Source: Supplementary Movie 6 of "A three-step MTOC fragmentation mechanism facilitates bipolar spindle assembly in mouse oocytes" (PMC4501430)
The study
The authors use live confocal microscopy of mouse oocytes, which lack centriole-containing centrosomes, to study how acentriolar microtubule-organizing centres (MTOCs) behave and how the meiotic spindle assembles. They perturb motor proteins and the kinase PLK1.

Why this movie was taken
It shows MTOCs and microtubules together in one live oocyte treated with BI 2536, a small-molecule PLK1 inhibitor (250 nM in the methods). The oocyte was released from prophase arrest. Single panel. EGFP-Cep192 (green) marks MTOCs; mCherry-MAP4 (magenta) marks microtubules. Chromosomes and the nuclear envelope are not labelled. Each frame is a z-projection of 25 confocal sections, 1.5 µm apart. The printed clock is h:min from nuclear envelope breakdown (NEBD), from -00:50 to 13:30; 87 frames, so about 10 min apart. No scale bar is visible in the frames seen; the methods give an imaged field of about 90 × 90 µm. This is the treated oocyte alone, with no control alongside.

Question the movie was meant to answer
When PLK1 is inhibited, how do the number, shape and position of MTOCs and the arrangement of microtubules change over time?

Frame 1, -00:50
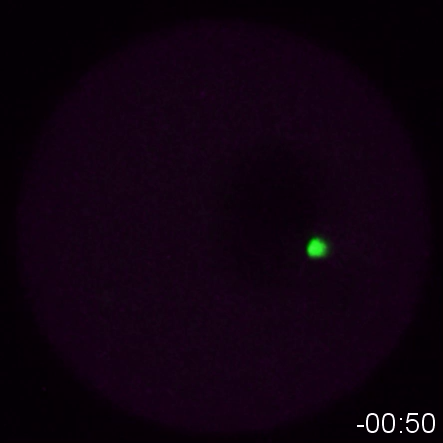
This mouse oocyte must build its meiosis I spindle without centrioles. Instead it uses MTOCs, clusters of pericentriolar proteins such as Cep192 that help nucleate microtubules. From other work on untreated oocytes, a few large MTOCs sit near the nucleus during prophase arrest. As meiosis resumes they loosen, are stretched along the nuclear envelope by dynein, and break into many small pieces after NEBD, with help from the kinesin KIF11. These pieces are then sorted to two poles as the microtubules form a bipolar spindle. PLK1 is a mitotic kinase that promotes MTOC remodelling and microtubule nucleation, so BI 2536 tests which of these steps need its activity.

Fifty minutes before NEBD, the oocyte still has its large nucleus, which shows as an off-centre region poor in MAP4. Cep192 is concentrated in a single compact, rounded MTOC about 4 µm across, at the nuclear edge, with no sign of stretching or fragmentation. MAP4 is spread through the cytoplasm, probably mostly unbound or on a fine network too sparse to resolve, with only hints of short fibres near the MTOC. The overlap of both signals on the MTOC appears only after strong brightening, so it is weak evidence for dense microtubules there. A compact MTOC is normal this early, so no drug effect can be inferred yet.

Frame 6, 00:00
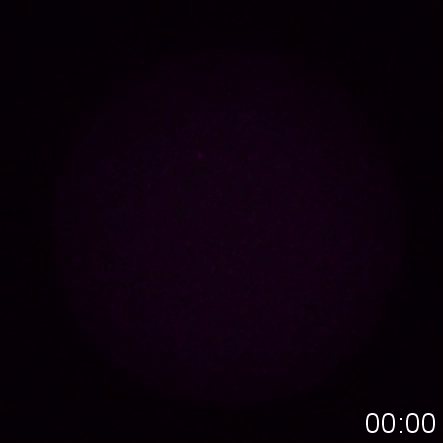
The oocyte reaches NEBD by the movie's clock, but this interval cannot show what its MTOC is doing. Ten minutes after the last note, Cep192 was still in one compact body, now overlying the nucleus and about 8 µm from its earlier place. The nucleus itself had hardly moved, so the MTOC more likely slid along the nuclear envelope, or turned with the nucleus, than travelled with a turning oocyte. It looked smaller and dimmer then, and no MTOC is clear from -00:30 onward. The cell outline shrinks and swells between time points and the nuclear region fades, returns faintly at -00:10 and fades again, so the imaged slab (about 36 µm deep) has probably drifted toward the cell's cap. Real dispersal of Cep192 would not change the oocyte's apparent width, so loss of the MTOC should not be read as fragmentation or as a PLK1-inhibition effect.

MAP4 remains diffuse with a few small specks and no aster or microtubule ball in the sampled cytoplasm. Envelope breakdown itself cannot be confirmed here, because the nucleus probably lies outside the slab.

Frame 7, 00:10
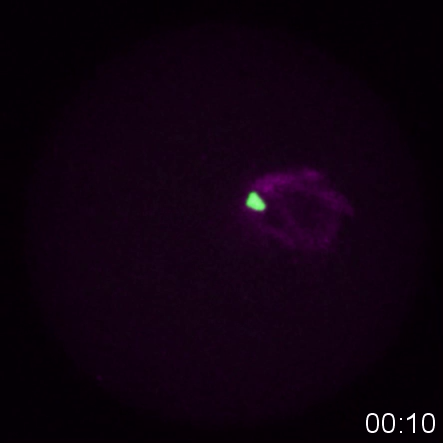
The oocyte is now building microtubules around the former nuclear region, while its MTOC remains in one piece. Cep192 marks a single compact, slightly angular body still about 4 µm across, so its earlier disappearance was not dispersal. The wider cell outline shows that the imaged slab is back near mid-cell, making the jump in signal largely a return to view. The microtubules could have formed at any time during the preceding gap.

MAP4 now outlines a hollow, irregular array about 20 µm wide, with the MTOC at one edge and the strongest bundles beside it. This fits microtubules growing from the MTOC and along remnants of the nuclear envelope, perhaps with chromosome-driven nucleation too. Faint strands across the interior suggest entry after NEBD, but in a projection they may lie above or below it.

Untreated oocytes are usually stretching and breaking up their MTOCs by now, so the intact MTOC fits a need for PLK1 in remodelling. Some microtubule assembly evidently proceeds despite the inhibitor.

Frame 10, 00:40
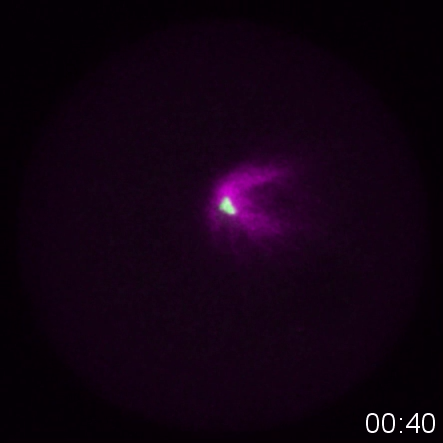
The oocyte is gathering its microtubules into a one-sided array focused on its single intact MTOC. MAP4 signal rises over these 30 minutes, and the hollow cage loses its far side. What remains is a C-shaped fan of bundles embracing the former nuclear region, with finer fibres splaying from the MTOC into the cytoplasm. This favours the MTOC as the main nucleation or anchoring site. Far-side microtubules may have depolymerised, been drawn in by minus-end motors, or left the imaged slab.

Cep192 stays in one angular body 3–4 µm across, with no stretching or fragments. Its brief dimming and blur at 00:20 reversed by 00:30, so that was probably focus rather than dispersal. The MTOC lies about 6 µm nearer the cell centre, and the array shifted with it, though oocyte rotation could contribute.

Without several MTOC pieces to sort, the array has no visible second pole. Microtubule assembly therefore continues under PLK1 inhibition while MTOC remodelling appears blocked, although residual PLK1 activity is possible.

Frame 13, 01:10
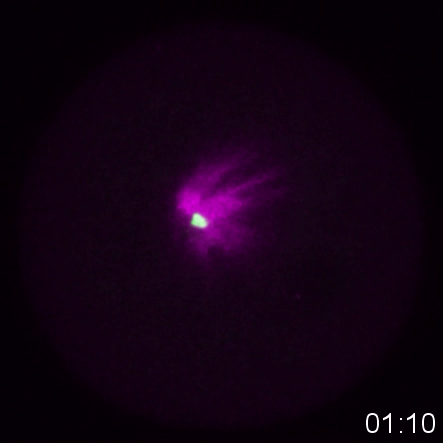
The oocyte is condensing its microtubules into a one-sided, comet-like array, with no opposing pole in view. The hollow centre of the C has filled: MAP4 now marks several straighter bundles, the longest about 20 µm, spreading through the former nuclear region. New growth, bundling or inward gathering could each explain this, possibly with microtubules stabilised around unlabelled chromosomes.

Cep192 remains in one angular body 3–4 µm across, and its brief fading at 00:50 reversed completely, again favouring a focus shift over dispersal. The MTOC moves steadily, about 6–7 µm in 30 minutes, past mid-cell with the fan trailing behind. In-plane rotation of the oocyte would barely move a body so near the cell centre, and a round MAP4-poor inclusion elsewhere in the cytoplasm stays roughly in place. Transport within the cytoplasm, probably by microtubule-based forces, is therefore likelier.

The densest MAP4 now lies about 5 µm to one side of the MTOC, which weakens my earlier view of it as the sole focus. Minus ends are perhaps also gathered there by motors, although the projection hides depth. PLK1 inhibition still appears to spare bundling while leaving the MTOC unfragmented.

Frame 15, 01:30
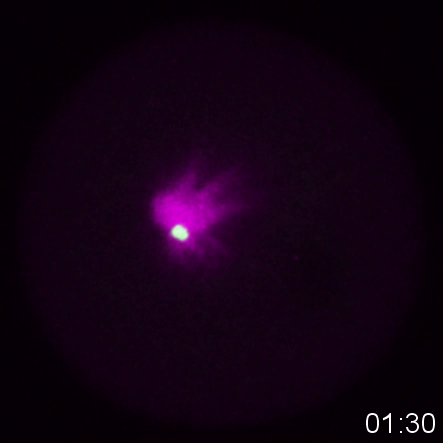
The oocyte is compacting its microtubules into a dense mass beside the single MTOC, rather than separating them toward two poles. In 20 minutes the separate bundles of the fan merge near their bases into a MAP4-rich body about 10–12 µm wide. The long outer bundles become shorter and fainter, while short fibres persist on the MTOC's other side. Motor-driven inward gathering and crosslinking would explain this, perhaps with stabilisation around unlabelled chromosomes. Loss of outer microtubules, foreshortening as the array tilts, or slight blur could also contribute.

Cep192 stays in one body 3–4 µm across, now somewhat rounder, with no stretching or shedding. Persisting 90 minutes after NEBD, this strengthens the case that remodelling is blocked: in an untreated oocyte from the same study that also began with one compact MTOC, it was stretched to about four times its width by 01:00 and broke up by about 01:10. The MTOC sits at the border of the mass, not at its centre, so it may anchor only part of the array. MTOC and array keep moving together at about 2.3 µm per 10 minutes, much as before, through the cytoplasm rather than with a turning oocyte, since the MAP4-poor inclusion elsewhere in the cell stays roughly in place.

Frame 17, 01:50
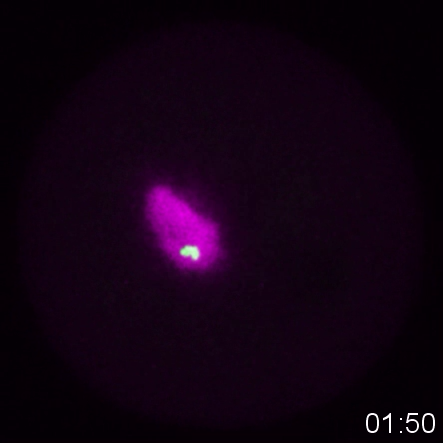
The oocyte is reorganising its compact microtubule mass into an elongated, spindle-like body, yet only one end carries an MTOC. The splayed outer bundles disappear almost completely over 20 minutes, and MAP4 fills a smooth-edged array about 20 µm long and 11–12 µm wide. Its far end narrows with no visible Cep192. Antiparallel sliding, probably by KIF11, together with crosslinking could elongate the array, perhaps around unlabelled chromosomes. An array tilting into the imaging plane would also look longer, and bipolarity cannot be judged from its outline.

The MTOC now changes shape: Cep192 becomes oval by 01:40, then bent and notched, about 4 µm across but still continuous. Microtubule forces may be deforming it, or rotation may expose another face of an irregular body. I should therefore soften “blocked” to no fragmentation so far. The MTOC now overlies the broad end, a few micrometres inside the tip, so microtubules extend past it.

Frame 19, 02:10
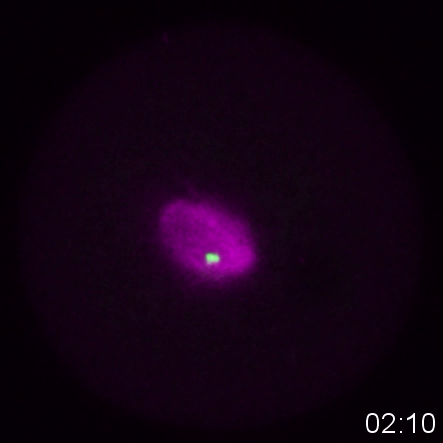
The oocyte is broadening its microtubule array into a barrel-like body, with its single MTOC on one flank. Over 20 minutes the narrow far end becomes blunt, and MAP4 spreads from about 11–12 to 14–15 µm in width, while length stays near 20–22 µm. The long axis also turns by roughly 20° and the array shifts about 5–6 µm, so neither end is now marked by Cep192, and my description of one MTOC-bearing end no longer holds. Microtubules are probably being ordered by motors and crosslinkers, perhaps around chromosomes, rather than only by the MTOC. Tilt of the whole array could produce part of this change, and two true poles are not established.

MAP4 looks dimmer, but its summed signal over the array holds steady, so much the same amount of polymer is being spread over a wider body. The MTOC stays in one piece: its notch persists at 02:00, then Cep192 forms a smaller body about 2.5–3 µm across, without visible fragments. Compaction, Cep192 loss or another viewing angle could explain this. Inhibited PLK1 still coincides with failure to fragment, though not with a rigid MTOC.

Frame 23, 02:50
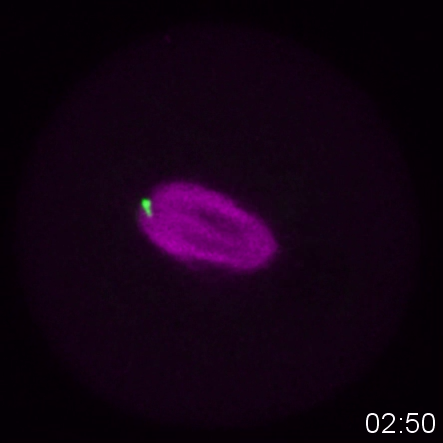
The oocyte now has a long, bipolar-looking spindle with its only visible MTOC at one end, so an elongated array can form without MTOC pieces to mark both poles. MAP4 first occupies a rounded mass about 19 µm long at 02:20, then extends to 23–25 µm at 02:40 and about 30 µm at 02:50, while width stays near 15 µm. Meanwhile the MTOC sweeps about 16 µm, from over the array to its tip, although the array's middle shifts only about 4 µm. KIF11-driven sliding and microtubule growth probably contribute. However, the shortening followed by rapid lengthening, with the MTOC swinging outward, also suggests a tilted spindle turning into the imaging plane. At 02:10 the MTOC was probably near an end seen obliquely, so my "flank" reading looks doubtful.

Lengthwise MAP4-poor gaps now separate the fibres, perhaps between bundles or where unlabelled chromosomes lie. The opposite end tapers without detectable Cep192, so its microtubules are probably focused by motors and crosslinkers.

After a brief blur, Cep192 marks a head with a short tail, about 4 µm long. Pulling may stretch it, but it stays continuous, and fragmentation is still not seen.

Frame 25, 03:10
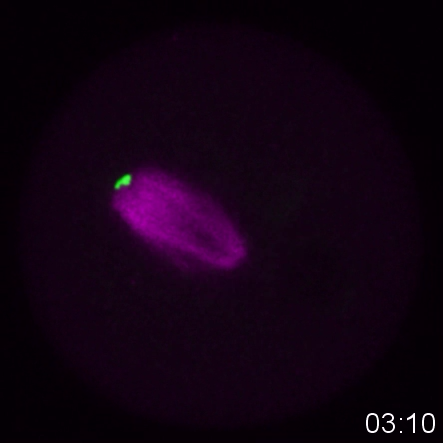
The spindle shifts off centre with its MTOC end leading. Over 20 minutes MTOC and array move together by about 6–7 µm, mostly along the long axis, and the axis turns by about 10°. In other mouse oocytes, actin-dependent forces carry the spindle to the cortex, so this may be early migration. The cell outline and a faint cortical speck barely move, arguing against simple in-plane rotation of the oocyte, though rolling in depth remains possible.

Length has levelled off near 30–32 µm, either because sliding and microtubule turnover now balance or because the axis already lies in the imaging plane. MAP4 becomes unequal, denser in the broad MTOC-side half and sparser toward the tapered far end; uneven nucleation or tilt could explain this.

Cep192 now forms a curved, two-lobed body about 4 µm long, capping one corner of the broad end. Fibre pulling probably deforms it, but it stays continuous and no second MTOC appears.

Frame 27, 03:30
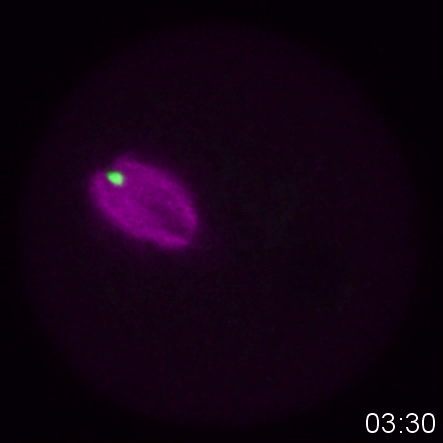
The spindle keeps moving off centre, and its apparent length falls from about 30 to 25 µm while width stays near 15–16 µm. Its middle advances about 7 µm over 20 minutes, but the MTOC moves only about 2 µm, so the far end is catching up. Sliding of fibres inward, loss of microtubules or a tilt of roughly 30° could each explain this. Tilt seems likely, because the MTOC now overlies the array instead of capping its corner, while the summed MAP4 signal does not fall, arguing against loss of microtubules. True shortening is therefore not established, although continued migration is still plausible.

MAP4-rich fibres now flank the MTOC on both sides and reach past it, leaving a notch in the broad end. The MTOC thus probably does not gather all the fibres of that end into one focus. After a blur at 03:20, Cep192 forms a compact body about 3 µm across; its two-lobed shape may have rounded up or is being viewed end-on. It has not fragmented, and the opposite end still lacks visible Cep192.

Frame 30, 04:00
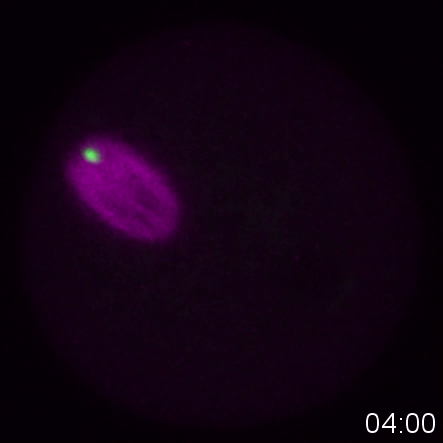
The oocyte keeps carrying its spindle off centre with the MTOC end leading, which strengthens the reading of early migration. Over 30 minutes the MTOC advances about 7 µm and the spindle's middle about 5 µm, while the cell outline stays nearly still, leaving the MTOC roughly 11 µm from the nearest cortex. Actin-dependent forces are the likely cause, although actin is unlabelled and rolling in depth is still possible.

The spindle recovers to about 28–30 µm by 03:50 as its MTOC end moves ahead; the far end follows by 04:00. This makes the shortening at 03:30 more likely tilt than loss of microtubules.

Both ends are now broad and rounded: MAP4 fills the notch beside the MTOC, and the far tip loses its point. Weak pole focusing, with fibres not gathered on the MTOC, could explain this, as could tilt.

Cep192 remains a single body about 3 µm across four hours after NEBD. It dims and blurs at 04:00, probably from a focus change, because MAP4 dims too. The far end still has no visible MTOC.

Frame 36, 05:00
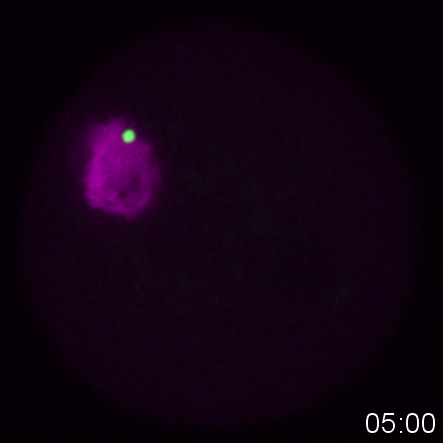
The spindle's link to its single MTOC appears loose. From 04:00 to 04:30 the MTOC runs about 7 µm ahead, to roughly 6 µm from the cortex, and sits just outside the MAP4-rich end. MAP4 then extends around and past it by 04:40–04:50. Fibres too sparse to resolve may tether it, and tilt could change the apparent gap, but the MTOC does not look like a stable pole focus.

By 05:00 the MTOC has swung back about 9 µm in 10 minutes, away from the cortex. The array's axis turns by roughly 40° and its length falls from about 26 to 21 µm. Such speed suggests the whole spindle pivoting and tilting more than microtubule loss. The spindle's middle stays off centre, so my MTOC-led migration reading weakens.

A MAP4-poor interior opens in the half away from the MTOC, perhaps where chromosomes lie or bundles splay. Cep192 is now one sharp, round body 2.5–3 µm across; its earlier dimming reversed, favouring focus over loss. Five hours after NEBD, it remains unfragmented.

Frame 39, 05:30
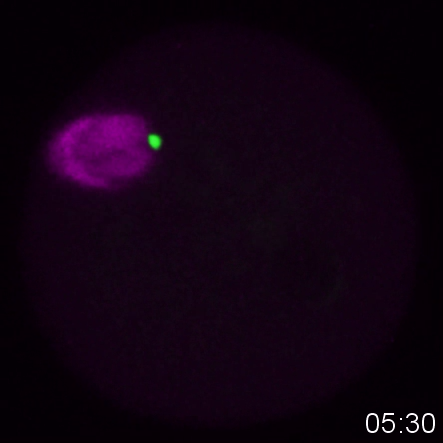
The oocyte turns its spindle so that the end without an MTOC faces the cortex and the MTOC faces the interior. Over 30 minutes the long axis swings by roughly 90°, about 75° of it after 05:10, when the array was nearly round and its axis poorly defined. The spindle's middle moves about 5 µm outward, bringing the MTOC-free end within a few micrometres of the cell edge. A speck at the cell edge and a round MAP4-poor inclusion across the cytoplasm both stay in place, so the spindle turns inside the oocyte rather than with it. Actin-dependent forces may pull or push it there, and part of the turn is probably out of plane. The MTOC therefore need not lead migration.

Cep192 stays in one body about 3 µm across, slightly angular by 05:30. It turns with the array and sits just outside a shallow notch in the inner end, so fibres probably tether it without focusing there.

MAP4-rich bundles now enclose a more elongated MAP4-poor interior. Unlabelled chromosomes or splayed bundles could explain this. Apparent length, about 21 µm, has barely changed, giving no sign of renewed elongation.

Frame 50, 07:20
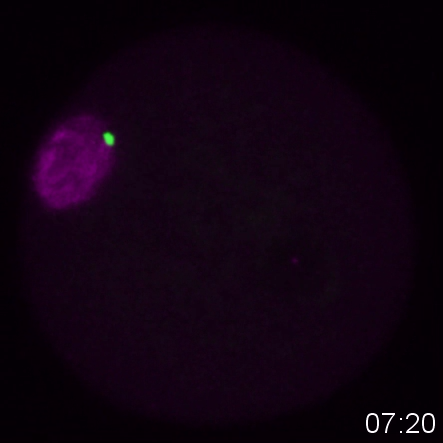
The oocyte brings its spindle against the cortex and then turns it from end-on toward side-on. MAP4 extends inward from about 21 to 26 µm by 06:20 while the MTOC-free end stays within a few micrometres of the cell edge; KIF11-driven sliding or a changing tilt could explain this. The array is back to about 24 µm by 06:40 and 20–21 µm by 07:20, as its middle moves out to roughly 10 µm from the cortex. By then the long axis lies within about 10° of the local cortex, so end-on anchoring, if any, was temporary. The MAP4-poor inclusion across the cytoplasm shifts only a few micrometres, so the spindle, not the whole oocyte, is turning. Actin-dependent forces probably pull it in, although tumbling in depth could contribute.

The single Cep192 body, 2–3 µm across, first sits against the inner tip, then on one shoulder as the array turns. Its dimming at 06:10–06:20 reversed by 06:30, favouring focus. MAP4-rich fibres now look curved and irregular, perhaps from poor alignment or an oblique view. The array's summed MAP4 signal also falls by about a third while the cytoplasm does not dim, through loss of microtubules or greater depth. Seven hours after NEBD, the MTOC remains unfragmented, and no polar body forms.

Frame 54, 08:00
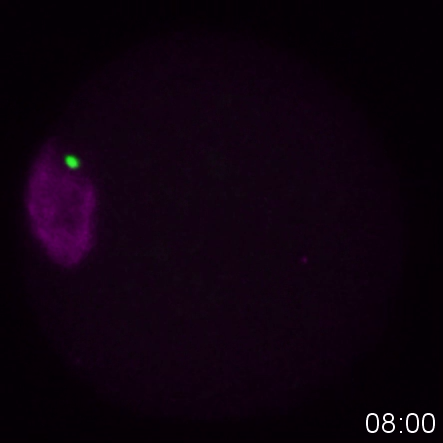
The oocyte keeps its spindle beside the cortex while the array slides along it, overturns slightly and lengthens. Over 40 minutes the spindle's middle travels about 10 µm, mostly along the cell edge. Its axis turns by about 45°, more than the local surface curves, so it passes through parallel at about 07:30 and ends roughly 20° oblique, with the MTOC-free end pointing slightly inward. A speck across the cytoplasm, which projects well inside the outline rather than at the cortex, moves only about 2 µm. That argues against simple in-plane oocyte rotation, though tumbling in depth remains possible. Cortical actin could hold or drag the spindle there.

Apparent length rises from about 20–21 to 24–26 µm while width stays near 14 µm. KIF11-driven sliding could do this, but a tilted spindle settling into the imaging plane fits equally well; at 08:00 the cell outline also narrows as the imaged slab shifts. No cleft, midzone or polar body suggests anaphase.

Cep192 stays in one body 2–3 µm across, and its blur at 07:40 reverses, favouring focus. The MTOC now sits in a notch at one end, with a faint wedge of MAP4 reaching past it on the cortical side, so fibres there still do not converge on it.

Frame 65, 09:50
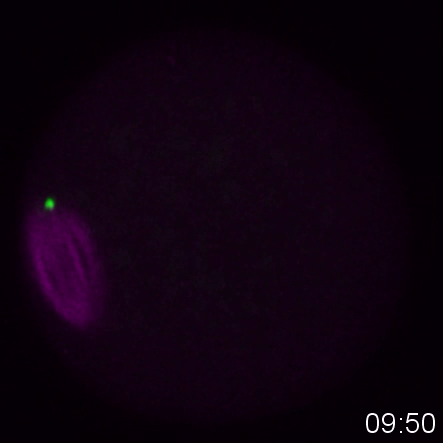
The oocyte holds its spindle against the cortex, and the array slides farther along the edge before settling nearly parallel to it. Its middle moves about 6 µm by 08:20 and 5 µm between 08:50 and 09:10, then stays nearly still. A speck at the cell edge, visible from 08:20, shifts by no more than about 2 µm, and another inside the far cytoplasm barely moves from 08:00 to 08:40. The spindle is therefore moving along the cortex, probably under cortical forces, rather than being carried by in-plane rotation of the oocyte.

MAP4-rich bundles now run straighter along the axis with clear gaps between them, probably through motor sliding and crosslinking. Length peaks near 29–30 µm, then returns to about 27 µm, a change small enough for tilt to explain.

Cep192 dims from 08:20 and fades to a haze at 08:40 but is sharp ten minutes later, so focus, not dispersal, explains it. The single body, now about 2–2.5 µm and notched, sits just outside the broader end, while the MTOC-free end is narrower, so pole focusing evidently does not require a visible MTOC. Nearly ten hours after NEBD, no polar body appears. In other work PLK1 inhibition blocks anaphase I (PMC4319955), but unlabelled chromosomes prevent staging here.

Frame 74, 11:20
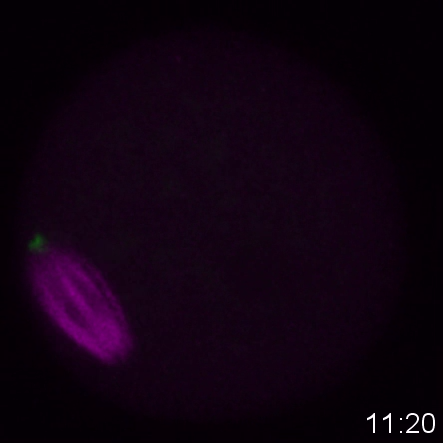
The oocyte keeps its spindle lying along the cortex and moves it again, with the MTOC-free end leading and the MTOC trailing. The array barely advances until about 10:30, then speeds up after 10:50. Its middle travels roughly 9 µm in all, and its axis turns by about 20° to follow the curved cell edge. A speck at the cell edge moves under 2 µm, whereas in-plane rotation of the oocyte would have carried it about 12 µm. Cortical actin flow or drag is therefore a likelier cause, though actin is unlabelled.

MAP4 brightens late, most strongly toward the MTOC-free end, through added microtubules, tighter bundling or a depth change. Length stays near 26–28 µm with lengthwise bundles and gaps, so the array looks like a steady state, without visible elongation or a polar body.

The trailing MTOC now stands off from the array: it touches the MAP4-rich end at 09:50 but lies nearly 4 µm beyond it at 11:20, another sign of loose tethering. Cep192 remains one compact body of about 2 µm until 11:10, then becomes a dim, wider haze in one time point. Because MAP4 does not dim with it, the MTOC end may be tilting out of focus; loosening cannot yet be excluded, although earlier fadings reversed.

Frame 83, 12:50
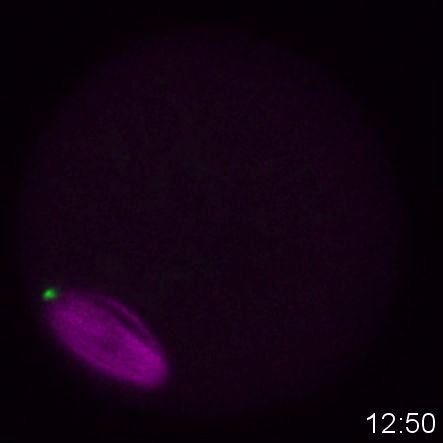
The oocyte still slides its intact spindle along the cortex with the MTOC-free end leading, while the array keeps its size. Over 90 minutes the spindle's middle travels about 9 µm with a pause from 11:40 to 12:00, and its axis turns by almost 20° to follow the cell edge. Cortical actin flow or drag could do this. The speck at the cell edge is lost after 11:30. A MAP4-poor inclusion in the cytoplasm shows no matching rotation but lies too near the cell centre to be decisive, so whole-oocyte rotation is less well excluded than before.

Cep192 is compact again at 11:30, dims to a haze at 11:40–12:00 and briefly at 12:40, and each time returns to one body about 2 µm across. The haze at 11:20 was therefore probably a focus effect, not loosening.

Length stays near 27 µm. MAP4 gaps are clear until about 12:20 and then fill, leaving one bundle separate on the cytoplasmic side, perhaps because the spindle rolls about its long axis or bundles rearrange. Turnover and sliding appear balanced. Nearly 13 hours after NEBD, no anaphase-like elongation or polar body is seen, consistent with arrest, although unlabelled chromosomes prevent staging.

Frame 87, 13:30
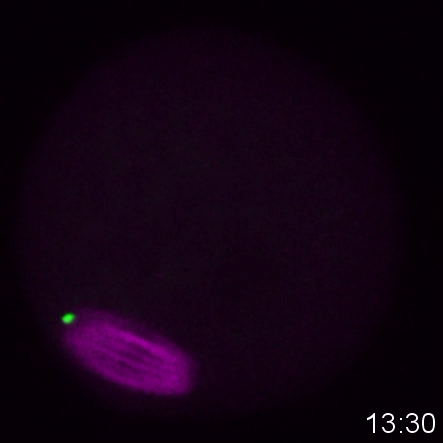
The oocyte ends the movie still holding one spindle and one MTOC, with no anaphase-like elongation or polar body. Over 40 minutes the spindle's middle slides another 5 µm along the cortex, MTOC-free end leading, and its axis turns by about 9°. Cortical actin flow or drag could drive this, but whole-oocyte rotation is not excluded.

Length stays near 27 µm. MAP4-poor gaps reappear by 13:00, and the bundle at the cytoplasmic edge gives way to a strong one inside the outline. This quick return favours rolling about the long axis or a focus change over lasting bundle loss.

Cep192 sharpens after 12:50 into one body about 2 µm across, just outside a shoulder of the trailing end. At 13.5 hours, inhibited PLK1 still coincides with no visible MTOC fragmentation or second MTOC, while microtubules form an elongated array, probably organised by motors, crosslinkers and chromosomes. Untreated oocytes from the same study fragment their MTOCs within hours, which supports a PLK1 effect. True bipolarity and meiotic stage remain unproven in this cell without pole and chromosome labels.

